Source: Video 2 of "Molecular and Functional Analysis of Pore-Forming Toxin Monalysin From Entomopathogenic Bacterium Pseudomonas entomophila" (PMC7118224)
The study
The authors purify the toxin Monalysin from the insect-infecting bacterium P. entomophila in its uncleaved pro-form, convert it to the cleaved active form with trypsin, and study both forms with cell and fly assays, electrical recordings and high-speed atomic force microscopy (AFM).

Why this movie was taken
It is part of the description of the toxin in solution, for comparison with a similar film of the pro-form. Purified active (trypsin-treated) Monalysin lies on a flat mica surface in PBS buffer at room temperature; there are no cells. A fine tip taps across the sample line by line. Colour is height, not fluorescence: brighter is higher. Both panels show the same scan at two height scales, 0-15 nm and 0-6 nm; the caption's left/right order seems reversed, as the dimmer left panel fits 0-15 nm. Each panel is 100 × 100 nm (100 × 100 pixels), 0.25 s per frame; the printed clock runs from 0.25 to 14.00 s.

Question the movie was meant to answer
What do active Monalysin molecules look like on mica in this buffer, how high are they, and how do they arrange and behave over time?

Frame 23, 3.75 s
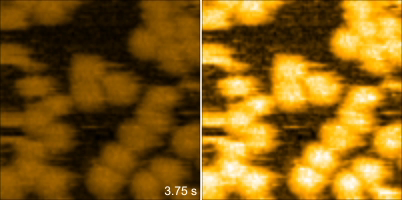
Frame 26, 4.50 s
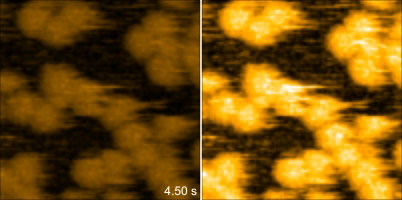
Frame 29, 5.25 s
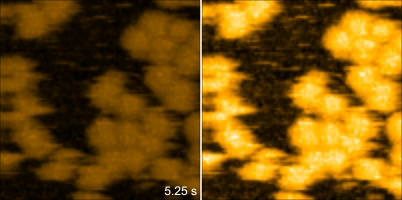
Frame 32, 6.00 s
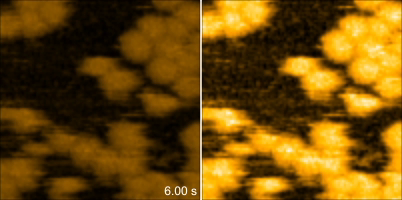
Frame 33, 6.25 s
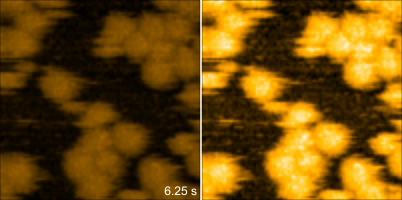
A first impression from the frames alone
Two mobility classes in one preparation: a pair and one single site stay put for about 11 s while most other oligomers move within one or two scans. Seen: the two summits at the upper right, about 11 nm apart, have counterparts in every scan shown from 3.00 to 14.00 s. They persist inside a raft (5.25 s), nearly alone (7.25-8.50 s), in a rosette (10.75 s) and after it disperses (13.50 s). The lower-centre site also stays filled while its neighbours change, including with bare mica around it at 12.75 s. Inference: mobility looks split into two classes, not spread over a continuum. Persistence does not follow neighbour number, because packed groups elsewhere vanish in 0.25 s. Possible causes are mica defects, two oligomer orientations (one rim sticky, the other not), incompletely processed or partly unfolded oligomers, or exposed membrane-inserting segments gripping the surface. If the difference lies in the protein, it could mark a conformational subpopulation of activated toxin. Replacement by identical oligomers between scans is not excluded.

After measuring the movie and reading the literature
A few toxin rings stick while others roam
In one film where most toxin rings wander over a mineral surface between scans, three particle positions stay filled for 11 to 14 seconds, and two of these were mostly bare at the start, but why they stick is untested.

What could not be tested comes first. No other opened movie (0 of 5) shows scattered active rings in PBS, and salt, force or wash-and-refill tests at this coverage are not in the files. The cause of sticking is therefore open.

Active Monalysin forms disk-like rings about 5 nm high. The authors describe them as rapidly moving on mica in PBS and strongly immobilised in low salt. The first reader noticed that a few do not move. In this one field that is correct for three positions: a touching pair at upper right and a single site at lower centre.

They were found in 43 of 45, 45 of 45 and 56 of 56 scans, the single site thus for 14 s. They drift together while their mutual distances hold to about 1 nm. Randomly shifted scans do not produce such sites. Elsewhere a summit recurs in 13% of cases after one scan and 5% after 24, with chance near 3%.

Two clean mobility classes are not shown. Fifteen linked runs last eight scans or more, including the three fixed sites, where chance gives 0.3 on average; five of the others lasting nine or more lie well inside the field. Three censored particles do not allow a lifetime fit. The reader's claim that persistence ignores neighbours is also weakened: fixed particles have more close neighbours (median 2 against 1), though they are sometimes nearly alone. Fixed and other particles do not differ in height, which makes leftover 14 nm pro-form unlikely.

The two pair positions were mostly bare at first: one in 10 of 10 scans, the other in 10 of 11, with one visitor that did not stay. They then filled within one scan of each other. This speaks mildly against mica spots that always hold what lands, but it was noticed afterwards, rests on drift taken mainly from the third site, and says nothing about that third site. Crops suggested that one particle stepped sideways to complete the pair; the measurements do not settle this.

I read this as uneven adhesion of similar oligomers to mica. Sticky spots, support by neighbours, tip effects and a protein subpopulation all remain possible, and replacement by identical molecules between scans is not excluded. The passages and figures read do not report fixed rings in PBS; Supplementary Figure 6, from this film, could be checked by legend only. The nearest opened works are the source paper itself and streptolysin O on membranes, where unequal mobility goes with a height change. What is new is small: three persistent positions in a film described as rapid motion.

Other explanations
Causes are not exclusive; likelihoods are judgements.

1. Mica sites that hold whatever lands (about 40%). For: fixed positions, and C never seen empty. Against, at A and B only: A was bare for 10 scans in a row, as are 3.3% of ordinary positions (post hoc), and B let one visitor go at frame 13. A depleted area or a late-forming site would escape this.

2. A protein subpopulation: orientation, incomplete cleavage, partial unfolding or exposed segments (about 20%). For: A and B became fixed on mica that had been mostly bare. Against: no height difference. Not tested: pore, face or shape, unresolved at 1 nm per pixel. Uncleaved double-stacked pro-form is unlikely, since it is 14 nm high.

3. Stabilisation by neighbours or pairing (about 25%). For: A and B became fixed within one scan of each other, touching; more neighbours around pinned sightings. Against: C stays with changing neighbours, and the pair stays when nearly alone.

4. Tip-driven motion exaggerates the contrast (possible, untested at this coverage in PBS).

5. Chance refilling at about 50% coverage: rejected as the source of the three sites. Fast exchange of molecules at an attractive site is not excluded.

6. Drift, display or repeated frames: rejected.

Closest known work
Nearest opened: PMC7118224 (source, passages). Same oligomers, mobile in PBS and immobile in low salt. New here: three persistent positions within one PBS field.

PMC9884259 (opened, passages): streptolysin O prepores diffuse faster than pore-state oligomers. Same: unequal mobility in one toxin preparation. Differs: lipid membrane, and mobility goes with a height change, not seen here.

PMC6255864 (opened, passages): annexin V, mobile molecules and immobile lattice trimers on a membrane; also notes drift from piezo-relaxation. Differs: immobility comes from the lattice.

Not opened: PMC4124203 (search result only: simulated protein adsorption on energetically uneven surfaces) and PMC4841516 (listeriolysin O).

Seven literature searches gave no report of pinned and mobile active Monalysin on mica.

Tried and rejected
Random frame shifts as null for occupancy and run length: do not give the three sites. Height difference: none. Independence from neighbours: measured against it, as pinned sightings have more neighbours. Strict two-class lifetimes: not supported, since intermediate runs exceed the null.

A step of one particle from about 8-10 nm to the right of B into B at frame 20: looked plausible in crops but not established. The old spot stays bright in later scans, which may be flank or new neighbours, and the linked run there spans frames 14-21, past the supposed step.

Correlation decay in movies 1, 3, 6 and 10 was measured, but these are unmatched by form, salt or crowding. One script failed on an option and was rerun. Not run: mixture fit, simulated hard discs, matched-control persistence.

